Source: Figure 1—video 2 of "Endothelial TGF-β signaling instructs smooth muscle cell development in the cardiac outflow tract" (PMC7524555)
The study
The authors made zebrafish lacking both copies of the TGF-β type I receptor Alk5 (alk5a and alk5b double mutants) and examine how the outflow tract (OFT), the conduit between the ventricle and the arteries, forms and works without it.

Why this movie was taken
It is part of the basic description of heart function in the mutant; a companion movie shows a wild-type larva. This is one live alk5-/- larva at 78 hours post-fertilization (hpf), in ventral view, with the heart beating. Tg(kdrl:EGFP) labels endothelial and endocardial cells, shown in white on black, so the bright lines are the inner lining of the heart and vessels; muscle and blood are not labelled. Single panel, single confocal plane, spinning disk. Printed labels: OFT, and V for ventricle. Methods state 100 frames per second for 150 frames, about 3–4 heartbeats; the file has 179 frames, some repeated, and no clock. Scale bar 20 µm.

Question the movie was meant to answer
How do the shape and size of the OFT change, if at all, over the heartbeat in a larva without Alk5?

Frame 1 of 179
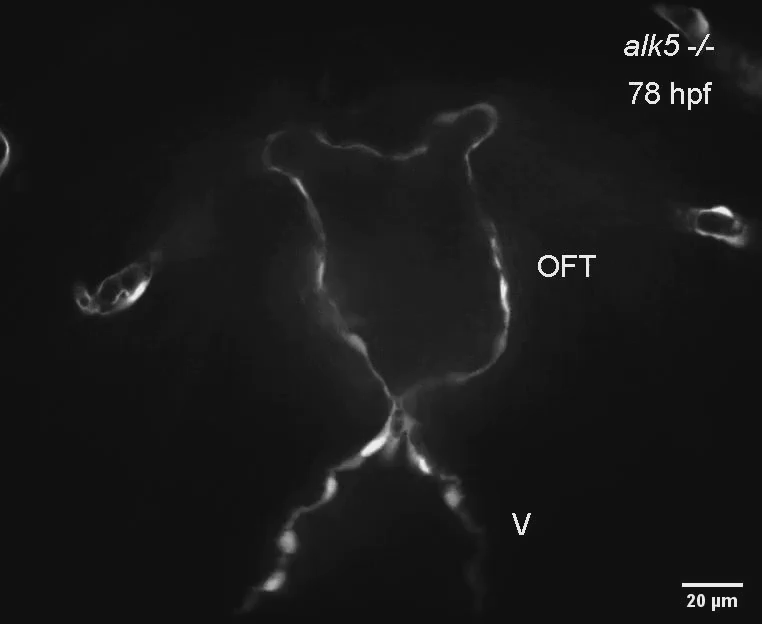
The outflow tract (OFT) receives each pulse of blood from the ventricle and passes it on to the arteries toward the head. In a normal larva its wall, an endothelial lining backed by matrix and developing smooth muscle, stretches as the ventricle ejects and recoils as it refills, smoothing flow into the delicate gill-arch vessels. Alk5 is a receptor through which TGF-β signals help build that wall. The movie asks how the tract handles pulsatile load without it. Only the kdrl:EGFP-positive lining is visible, so blood, muscle and matrix must be inferred.

Here the OFT is a broad sac, roughly 60 µm across, with thin, stretched endothelium and two distal corners that probably lead into the arteries. At its base, the lining from both sides converges on a neck with almost no visible lumen, where the valve forms. The ventricular endocardium diverges below it, its cells bulging thickly along a scalloped lining, unlike the flat cells of the OFT.

The tract is therefore wide while its inlet looks shut in this plane, which suggests that it is holding blood between ejections. One frame cannot fix the phase of the beat, nor separate a permanently dilated wall from one distended at this moment.

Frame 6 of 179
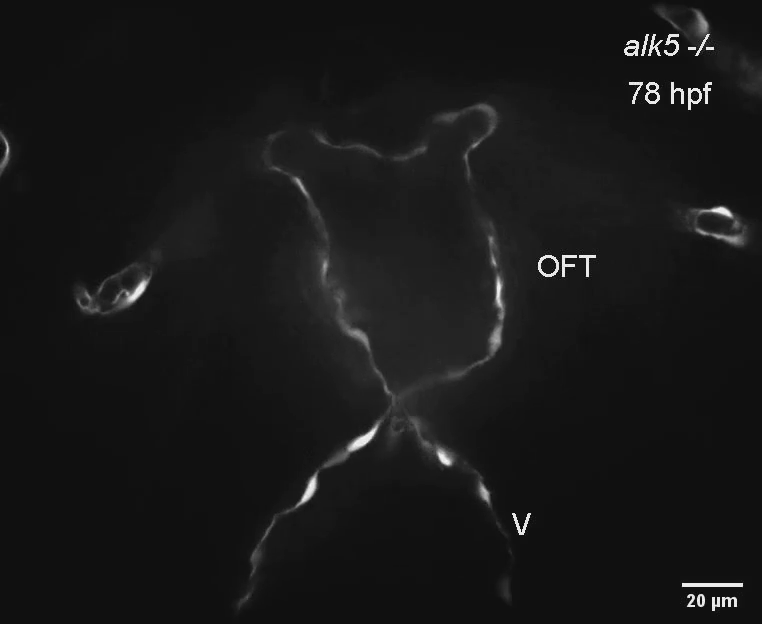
The ventricle is relaxing and refilling, which places this interval in early diastole, within about 50 ms. Its two walls swing apart by roughly 15 µm near the bottom of the view, and the endocardial cells that bulged into the lumen are drawn out into spindles joined by thin, straight stretches. Their earlier thick, scalloped form was therefore largely bunching by the contracted muscle, not a fixed difference from OFT cells.

The OFT does the reverse, more weakly. Its side walls move inward, narrowing the sac by about 4 µm, and the lining near its base begins to wrinkle, as a sheet does when tension drops. The neck stays pinched in this plane, so blood is probably draining onward into the arteries as the wall recoils, though leakage back outside this plane cannot be excluded. The distal corners barely move. Even while losing volume the mutant tract remains wide, but how far it recoils is not yet clear.

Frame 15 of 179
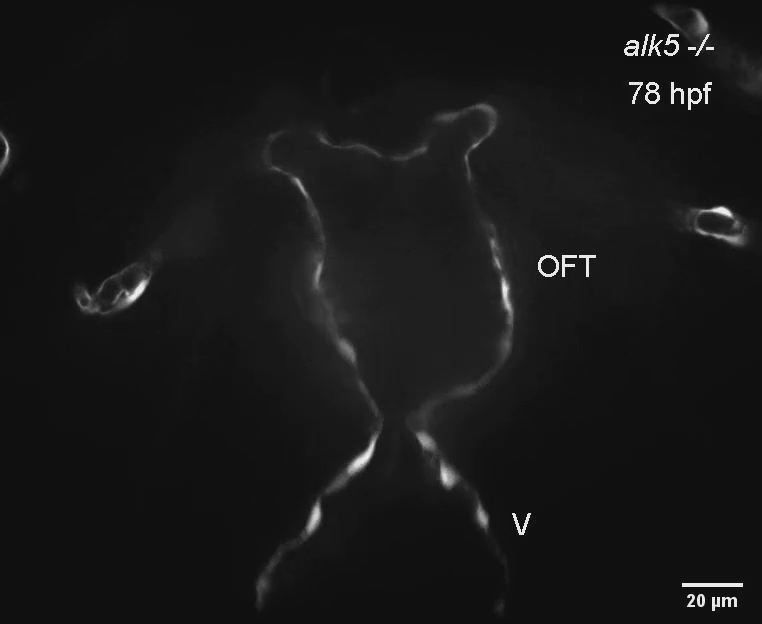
The ventricle takes its last filling and then begins its next contraction, and blood is probably entering the outflow tract (OFT). At first the lower ventricle still widens by about 4 µm, yet the base of the OFT already descends about 3 µm and the valve linings part to a small, half-open gap. Shortening ventricular muscle cannot explain that first step; the filling ventricle, or a contracting atrium outside the view, may shift the base and nudge the valve.

The ventricular walls then close by about 10 µm near the bottom of the view, and the base descends about 4 µm more, as expected when muscle pulls on the valve ring. The neck opens quickly to roughly 9 µm, as if ventricular pressure had just exceeded OFT pressure. A different level of the neck moving into focus could contribute, but the OFT lining changes with it: the lower sac widens by about 8 µm and its wrinkles smooth out. The distal corners stay put, so the compliant part is the proximal wall, stretched both sideways and lengthwise.

Frame 6 was therefore close to the end of filling.

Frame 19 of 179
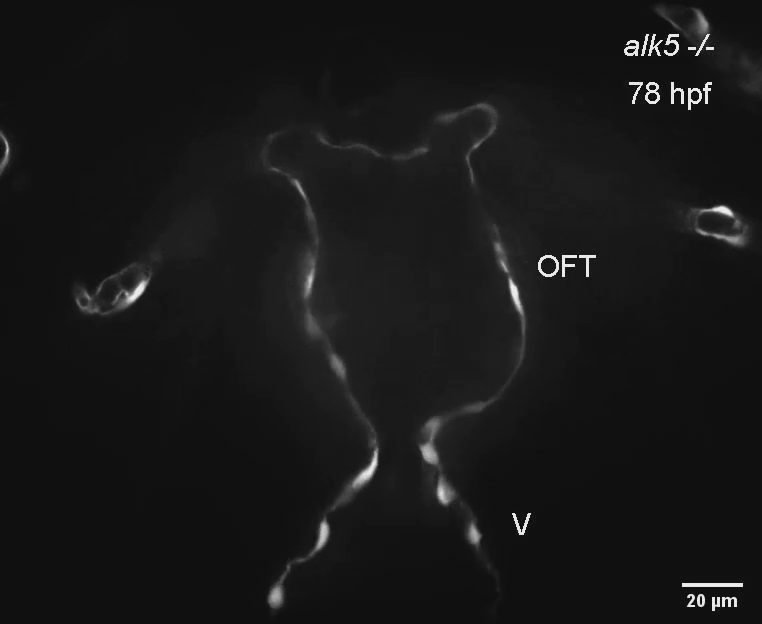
The ventricle is in full ejection, and the outflow tract is taking in blood faster than it passes it on, so its wall stretches. The neck widens steadily from about 9 to 14 µm while the ventricular walls close by roughly 10 µm near the bottom of the view. The ventricular endocardial cells shorten and round up, and the lining between them kinks, which supports the earlier idea that contracting muscle bunches them.

The proximal tract broadens from about 61 to 70 µm, and its base descends another 4–5 µm. Pressure probably drives the widening, while the shortening ventricle pulls the tract longer. One side balloons into a shoulder overhanging the neck, while the other remains a straighter slope, so load or wall stiffness may be uneven, although an oblique plane could look similar. The corners and roof hardly move, perhaps because they are tethered to the arteries.

The mutant wall is clearly distensible; whether excessively so needs the wild-type comparison.

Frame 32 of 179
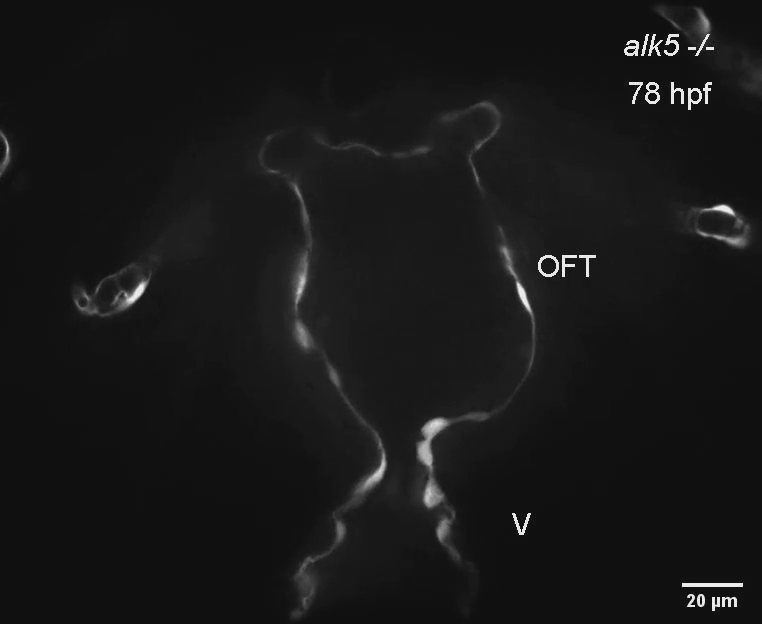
The ventricle is in late ejection, and the outflow tract is approaching its fullest point of this beat. The proximal tract widens from about 71 to 78 µm, mostly in the first half of the interval, then nearly stops although the ventricular walls keep closing, by about 16 µm just below the neck. Inflow is probably now nearly matched by runoff into the arteries, or the wall is reaching a stiffer range of stretch.

Both side walls move outward about equally, so the overhanging shoulder need not mean that one side is softer. The roof and corners again barely move.

The neck holds near 14 µm, then narrows to about 11 µm but stays open. Contracting muscle around it is the likeliest cause, since the endocardial cells there crowd into a thick stack and the lining below folds. Valve closure would need pressure to reverse, and the tract is not yet recoiling.

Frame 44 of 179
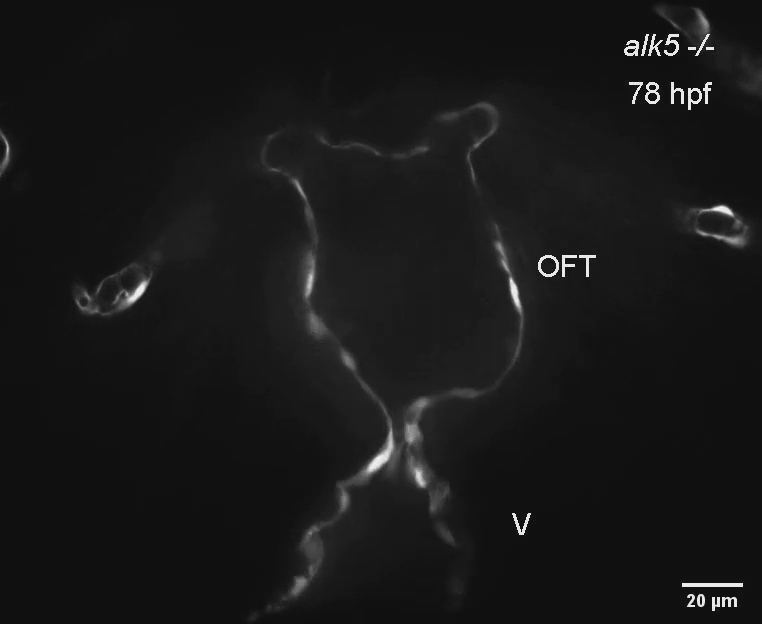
The heart crosses from the end of ejection into relaxation, and the outflow tract begins to give back the volume it stored. The proximal sac holds near its 78 µm maximum at first, then narrows to about 70 µm, fastest at the end. The base rises several micrometres. About half of that rise comes while the ventricular walls near the bottom of the view are still closing, so lengthwise recoil begins before the ventricle lets go. The other half comes in the last few frames, as the ventricular lining swings outward and relaxing muscle probably stops pulling on the valve ring.

The neck narrows from about 11 to 5 µm and starts before the sac shrinks, which supports muscle squeezing it first. Falling ventricular pressure probably adds to closure now. Faint strands, probably immature valve tissue, begin to cross the remaining gap. They may already hinder backflow, but some blood could still slip into the ventricle; flow is not labelled.

The roof and corners stay fixed, and the mutant wall clearly retains some elastic recoil, but the sac is still well above its width before ejection.

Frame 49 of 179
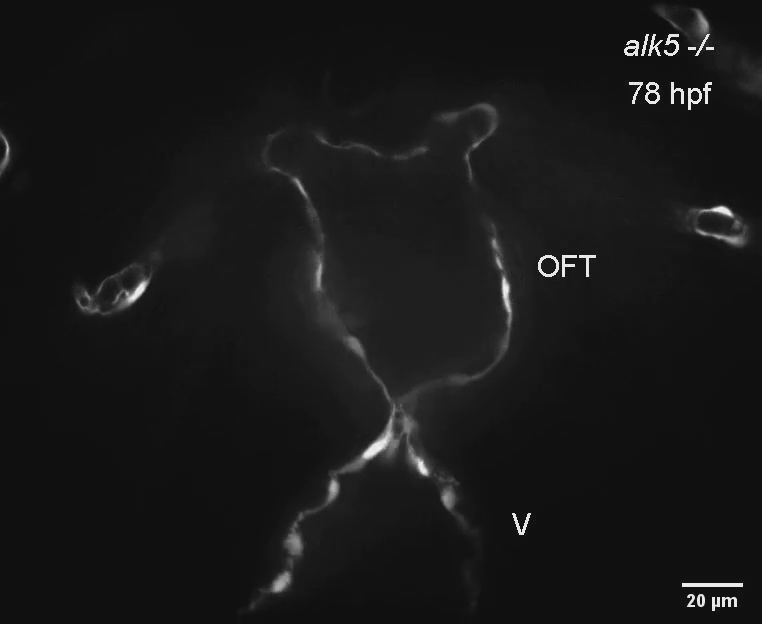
The ventricle is relaxing into early diastole, and its outlet is closing while the outflow tract recoils. The endocardial linings swing apart by about 9 µm below the neck, and the crowded cells separate along the lining, so relaxing muscle is undoing the systolic bunching.

The roughly 5 µm gap at the neck shrinks steadily until the linings meet at its OFT-facing end, leaving only a small pocket beneath. Because the ventricle is widening as this happens, muscle squeeze can no longer be the main cause. Pressure in the tract probably now exceeds ventricular pressure and pushes the immature valve tissue together, though the rising base could also bring a narrower level into focus.

The sac narrows from about 70 to 62 µm and its base rises about 6 µm, while the roof and corners stay fixed. Once the neck seals, further recoil should drive blood mainly into the arteries, leaving less opportunity for backflow, but a leak outside this plane remains possible.

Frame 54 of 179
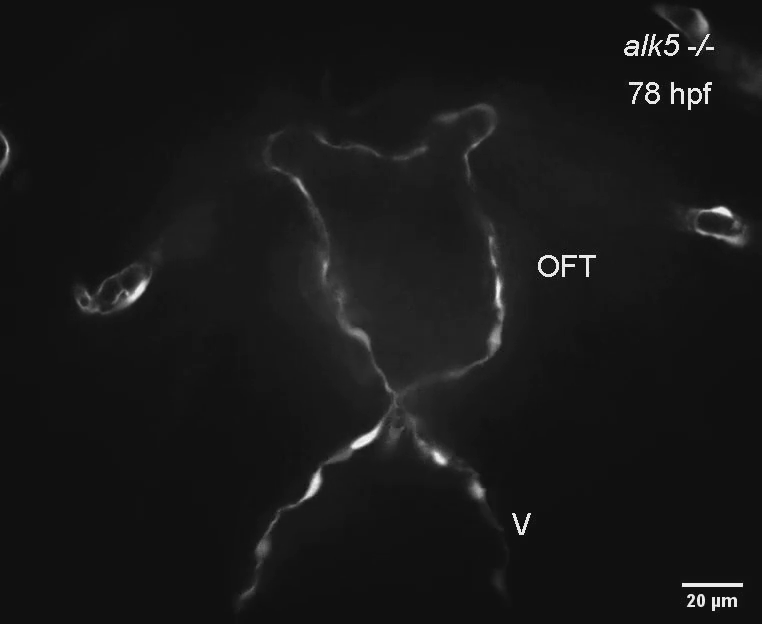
The ventricle is filling against a closed outlet, while the outflow tract (OFT) empties the last of its stored volume. The ventricular linings swing a further 15–20 µm apart below the neck, and the endocardial cells draw out from rounded bulges into spindles as relaxing muscle stretches the lining. Blood is probably entering from the atrium, outside the view.

The valve linings stay in contact at their OFT-facing end, with a small pocket and a tuft of probable valve tissue on the ventricular side. Because the seal holds in this plane while the sac shrinks, most OFT blood is probably leaving through the arteries, although an out-of-plane leak remains possible.

The sac narrows from about 62 to 56 µm, its base rises about 3 µm, and one side wall buckles as tension falls. The tract is now back near its pre-ejection width, so the mutant wall recovers most of its roughly 22 µm stretch without Alk5. The roof and corners remain fixed.

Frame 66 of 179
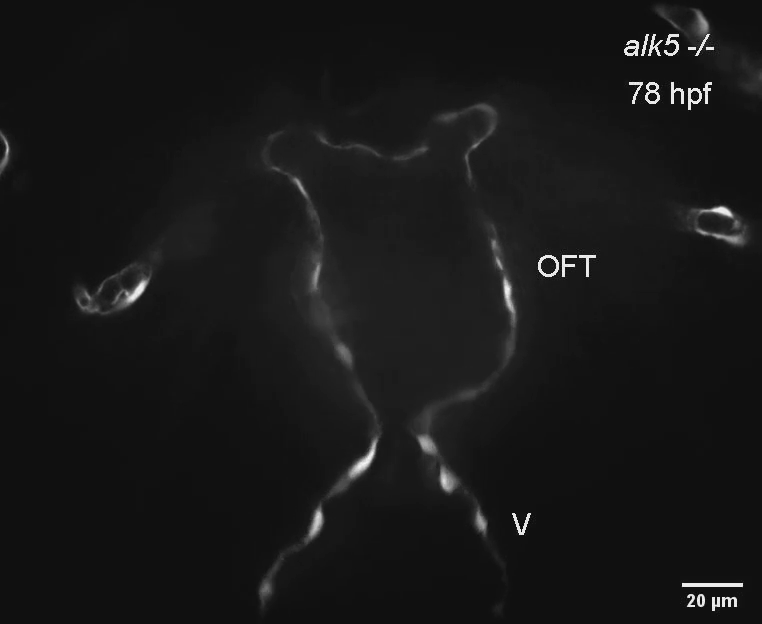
The ventricle finishes filling and begins its next contraction, so the outflow tract (OFT) is loaded again. The valve linings lose contact first, leaving a gap of about 7 µm while the ventricle is still broad and the sac has barely widened. Ventricular pressure may already be rising, but the tuft of probable valve tissue fades as the base moves, so a change of level could account for part of this gap. A brief leak is possible, though the sac does not visibly shrink.

The ventricular walls then close by about 8 µm near the bottom of the view, the neck reaches about 11 µm, and the mid-sac widens from roughly 57 to 64 µm. Its buckled wall straightens, as expected when inflow restores tension. The base descends about 8–10 µm while the roof and corners hold. As in the previous beat, the first 3–4 µm come while the ventricle is still widening, so filling or a pull from the unseen atrium may start the descent before shortening muscle completes it.

The slow-then-fast opening repeats the previous beat about 50 frames later, roughly 0.4–0.5 s allowing for repeated frames. The stretch is therefore cyclic: the mutant wall recoils, then refills.

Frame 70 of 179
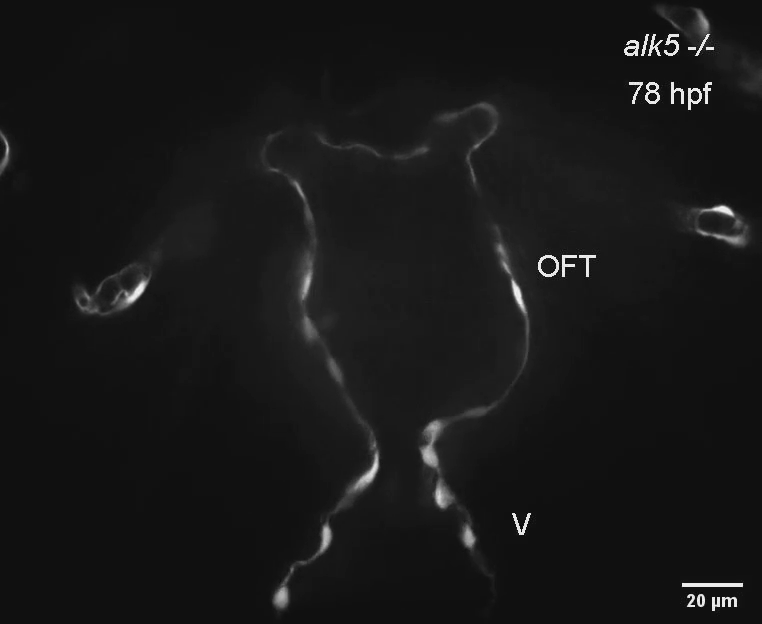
The ventricle is now ejecting in its second beat, and the outflow tract is again taking in blood faster than the arteries drain it. The ventricular walls close by about 9 µm near the bottom of the view, and their lining kinks between the shortening endocardial cells.

The neck opens from about 11 to nearly 14 µm within some 20–30 ms, alongside the widening sac, then levels off while the sac goes on from about 64 to 72 µm. The muscle or matrix around the neck may limit its spread, whereas the OFT wall beyond still yields to pressure. Widening is fastest early, perhaps because runoff is rising or the wall is stiffening.

Both side walls move outward by similar amounts, so the recurring overhang probably reflects the tract's shape more than one soft side. The base descends about 5 µm, while the roof and corners hold.

This nearly repeats the state reached about 51 frames earlier, so the mutant tract's loading is consistent so far from beat to beat.

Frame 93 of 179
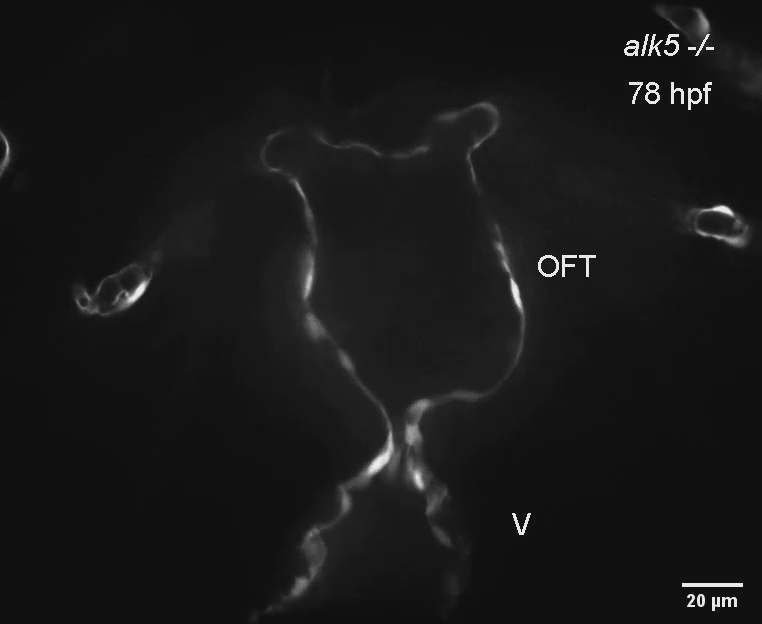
The ventricle finishes its second ejection and starts to relax, and the outflow tract turns from storing blood to giving it back. The sac widens from about 72 µm to a plateau near 76 µm, then narrows to about 69 µm, mostly in the last few frames. This peak nearly matches the first beat's 78 µm, so the mutant wall shows no sign of stretching further from one beat to the next.

The neck narrows steadily from about 14 to 5 µm, starting while the sac is still widening. That order again favors muscle squeezing the neck before reversed pressure could close it. Faint strands, probably valve tissue, appear in the gap as it narrows, though they may be moving into focus.

The base begins rising during the plateau and climbs about 7 µm, so lengthwise recoil starts before sideways recoil, probably as the ventricle's pull eases while pressure keeps the sac wide. The neck is still open as the sac shrinks, so brief backflow remains possible. The roof and corners hold.

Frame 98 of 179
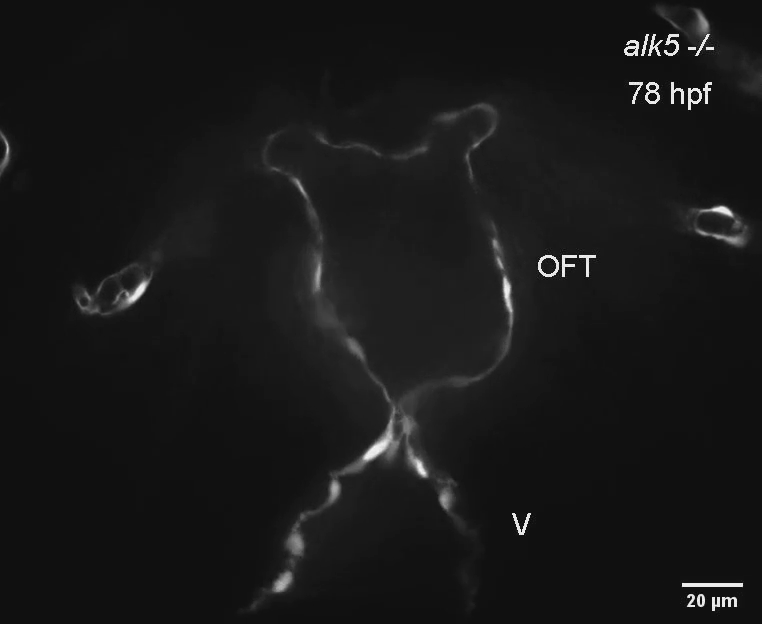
The ventricle relaxes further into early diastole and its outlet closes, as the outflow tract (OFT) recoils for the second time. The ventricular linings swing about 7–11 µm apart below the neck, and the bunched endocardial cells spread along them.

The 5 µm neck gap shrinks steadily until the linings meet at its OFT-facing end. As the ventricle is widening, higher pressure in the tract, rather than muscle squeeze, probably presses the valve tissue together. Fine strands, perhaps immature leaflet tissue, bridge the gap from the start of this closure and then the small pocket beneath. One OFT wall cell blurs, so the wall also shifts through the plane, and the seal is certain only at this level.

The sac narrows from about 69 to 62 µm and its base rises about 5 µm, matching the first beat. In both beats, about two-thirds of the recoil precedes full contact of the linings, but the strands already cross the gap when only about 40% has occurred. If they are leaflets, the valve may begin to hinder backflow well before the linings meet; arterial runoff could then explain much of the early shrinkage.

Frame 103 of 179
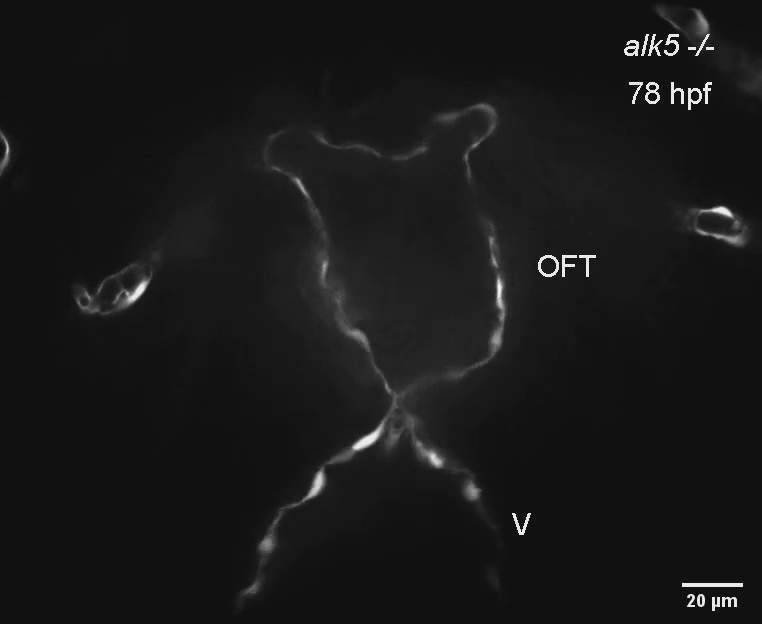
The ventricle is filling in its second diastole while the outflow tract (OFT) finishes its recoil against a closed outlet. The ventricular linings swing about 15 µm apart below the neck, and relaxing muscle and incoming blood probably pull the endocardial cells out of their bunched state, as the lining between them straightens.

The linings stay in contact at the OFT-facing end of the neck, and the small looped strands beneath, probably immature valve tissue, spread slightly as the ventricular side is drawn open. This repeated seal in the same plane favours onward runoff for this last portion.

The sac narrows from about 62 to 57 µm and its base rises about 3 µm, returning to the size it had before this beat. Its side walls crinkle, suggesting tension is now low. The remaining breadth is therefore probably the wall's own resting shape rather than distension, which helps with the question left open at the start; whether that is abnormally wide needs the wild type.

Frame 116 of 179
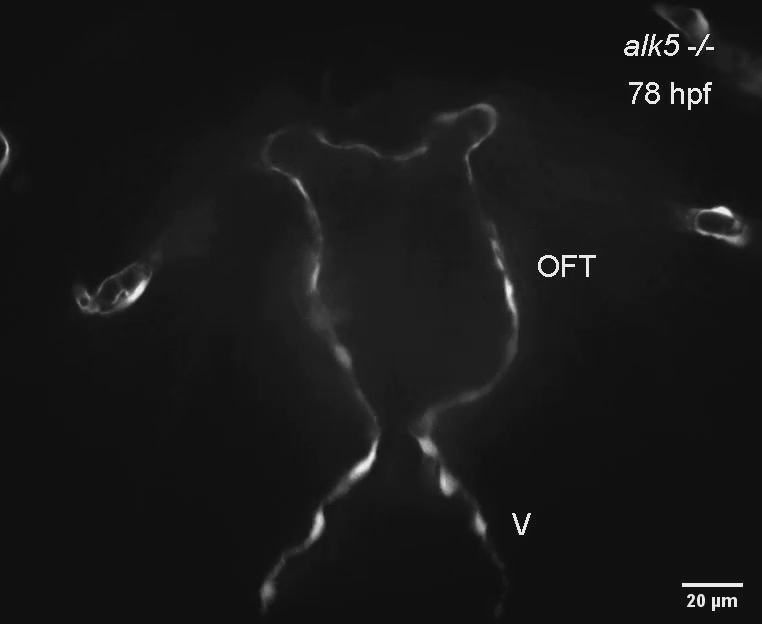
The ventricle tops off its filling and begins its third contraction, again loading the outflow tract (OFT) about 50 frames after the previous beat.

The neck opens in two steps. While the ventricle is still at its broadest, the valve linings separate to about 7 µm and the base descends roughly 5 µm, yet the sac hardly widens. This recurring half-open state may reflect a late push from the atrium, raising ventricular pressure enough to nudge the valve apart before ejection, but the atrium is out of view. The looped strands of probable valve tissue fade as the gap appears, so the valve may also be sliding through the plane. The sac does not visibly shrink, which argues against a large leak back.

The neck then jumps to about 12 µm as the ventricular walls close. The mid-sac widens from about 57 to 64 µm and its crinkled wall pulls smooth, as expected once ejected blood restores tension. The roof and corners stay fixed, so the proximal wall again takes up the stretch.

